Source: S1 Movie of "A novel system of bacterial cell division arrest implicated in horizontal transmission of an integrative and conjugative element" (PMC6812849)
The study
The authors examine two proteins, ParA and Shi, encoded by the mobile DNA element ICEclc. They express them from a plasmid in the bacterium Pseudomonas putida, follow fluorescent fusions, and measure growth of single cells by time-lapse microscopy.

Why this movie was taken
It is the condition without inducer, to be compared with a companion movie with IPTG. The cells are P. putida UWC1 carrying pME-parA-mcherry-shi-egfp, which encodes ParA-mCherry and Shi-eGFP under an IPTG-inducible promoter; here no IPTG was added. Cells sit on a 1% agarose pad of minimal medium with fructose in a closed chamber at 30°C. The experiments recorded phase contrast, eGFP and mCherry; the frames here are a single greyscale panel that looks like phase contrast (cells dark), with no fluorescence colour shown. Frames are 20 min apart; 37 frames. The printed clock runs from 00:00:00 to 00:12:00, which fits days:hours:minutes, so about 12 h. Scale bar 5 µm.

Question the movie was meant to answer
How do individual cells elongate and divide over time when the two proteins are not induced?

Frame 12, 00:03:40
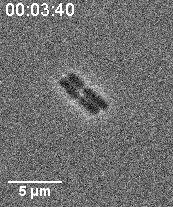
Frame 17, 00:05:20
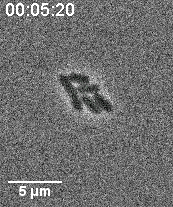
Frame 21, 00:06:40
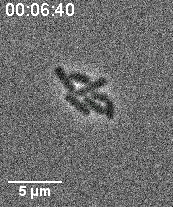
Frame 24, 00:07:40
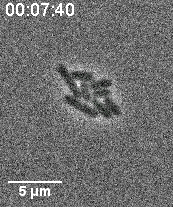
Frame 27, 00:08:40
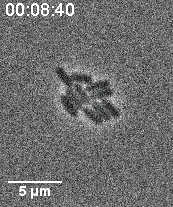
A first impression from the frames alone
Two granddaughters stop growing at birth without inducer, while their sisters keep dividing. Seen: one daughter of each second-generation division stays near 1.7-1.9 µm from 03:40 to 12:00. Over the same time its sister's line divides two to three times. Both cells stay dark, with no lysis. Their mothers reached about 4.3 µm at roughly the founder's rate, so the change from growing to not growing is abrupt and coincides with birth. It is not a gradual slowdown. Established: ICEclc transfer-competent cells are reported to divide only a few times, an effect attributed to shi and parA. Inference: rare leaky Shi/ParA expression, unequal inheritance of damage or protein, plasmid-related stress or a dormant state could cause it. It matters because the no-inducer control is expected to grow uniformly. Confidence is high for the upper cell and moderate for the crowded one.

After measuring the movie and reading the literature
Two of four uninduced granddaughters stop growing
In one small colony of Pseudomonas putida that should have been growing freely, two of the four granddaughter cells stayed about 2 µm long, one of them for over eight hours and the other for at least three and a half, while their sisters grew and divided.

Two tests that the causal claim needs cannot be run here: raw eGFP before arrest, and an empty-vector or plasmid-free control. The cause is therefore untested, and the count is two of four granddaughters in one colony.

Seen. When focus returns at 220 min there are four granddaughters. The upper one, U, keeps 1.83 ± 0.07 µm over 26 frames, with a slope not different from zero. Its sister, measured the same way, grows from 2.29 to 3.80 µm and divides, and that line divides again. In the other pair R2 keeps 2.08 ± 0.07 µm while its sister grows and divides. R2 is secure to frame 23; a rearrangement follows, after which a cell of 1.87-2.15 µm in its place is probably the same one.

Not seen. 'Abrupt at birth' goes too far: both births lie in defocused frames 9-11, and the mothers were last measured at about 3 µm. All three no-IPTG colonies in S3 Fig lack the same time points after the 60 min offset, so an injury during a run-wide disturbance stays open.

The movie also holds a faint green overlay. Both stalled cells are greener than their sisters in every compared frame, 6 of 6 and 5 of 5. Against a causal reading: U equals its sister within error when first seen, and it exceeds two crowded growers in only 5 of 6 and 4 of 6 frames. R2 does exceed both, in 6 of 6. Neither cell has red excess. Loss of dilution would explain the slow rise, but that is inference.

ParA/Shi induction makes long, late-dividing cells, and in S2 four of four granddaughters lengthen (by eye). Fig 6A shows about six near-zero points of 177 without IPTG and one low point of 192 with it (by eye). This speaks against the proteins as cause. However, two of four here is well above six of 177, which argues for a shared trigger or inherited state rather than rare independent chance.

The source paper plots a few such points without comment and drops cells that never divide from Fig 4C and 4E. The nearest outside paper opened, on E. coli old daughters, reports the same kind of sister difference with known poles. What is left as new is only this lineage picture.

Verdict: a real pair of non-growing cells in an uninduced colony, most likely sporadic arrest or damage. It warns that this control is not uniform; it does not support a ParA/Shi mechanism.

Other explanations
1. Shared event in the focus gap (chamber, flow or temperature) that injured cells: about 15%. For: both births lie in the gap; 2 of 2 pairs affected; S3 Fig colonies n1-n3 (3 of 3) lack points at 100-140 min, which is frames 9-11 after the 60 min offset. Against: both sisters grew on. 
2. Old-pole or damage inheritance: about 15%. For: one daughter of each of 2 divisions stalls; E. coli precedent. Against or untested: pole history is lost in frames 9-11. 
3. Leaky Shi-eGFP/ParA-mCherry: about 12%. For: 2 of 2 stalled cells greener than sisters in every compared frame, R2 possibly from first view; authors suspect leakiness in Sphingobium. Against: short shape; no red excess; U equals its sister at first view and is no greener than some growers. Green may be autofluorescence; red may simply lie below the display threshold. 
4. Tracking error: under 3% for U, about 15-20% for R2 after frame 23; this would not undo the earlier flat stretch. 
5. Crowding: unlikely, since U is at the edge.

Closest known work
PMC6812849 (source, opened): nearest. Same strain and condition; plots rare near-zero elongators without IPTG. Left as new: the lineage picture in one colony, with one daughter of each of two divisions flat while its sister divides, and the higher green in both. It cites ref 14 for tc cells that stop after a few divisions (not opened); Fig 2 describes the P. putida used as without ICEclc. PMC11963536 (opened, passages): nearest outside paper. E. coli old daughters show more growth arrest near stationary phase; same sister difference, but pole age known, other species, many lineages. PMC6792439 (opened, passages): E. coli ageing and the debate over fluorescent proteins and light as stressors. PMC9286271 (opened, passages): ICEclc bistability; passages found do not cover arrest in ICE-free cells.

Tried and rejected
First founder fits used a misplaced axis and were discarded, redone by threshold: 3.34 to 4.74 µm in 80 min. Two collapsed R2 fits, frame 21 without prior and frame 36, are failures. Duplicate frames: none, neighbouring frames differ by 31-32 grey levels throughout. Out-of-focus light as the source of green: my first view that it was rejected for U is withdrawn in part, since two growers in crowded places match U in several frames. Red overlay in stalled cells: none, red minus blue -0.24 (U) and -0.33 to -0.62 (R2), at or below growers. Pole ages: not traceable through frames 9-11. One search for the 2013 mating-body paper did not find it.

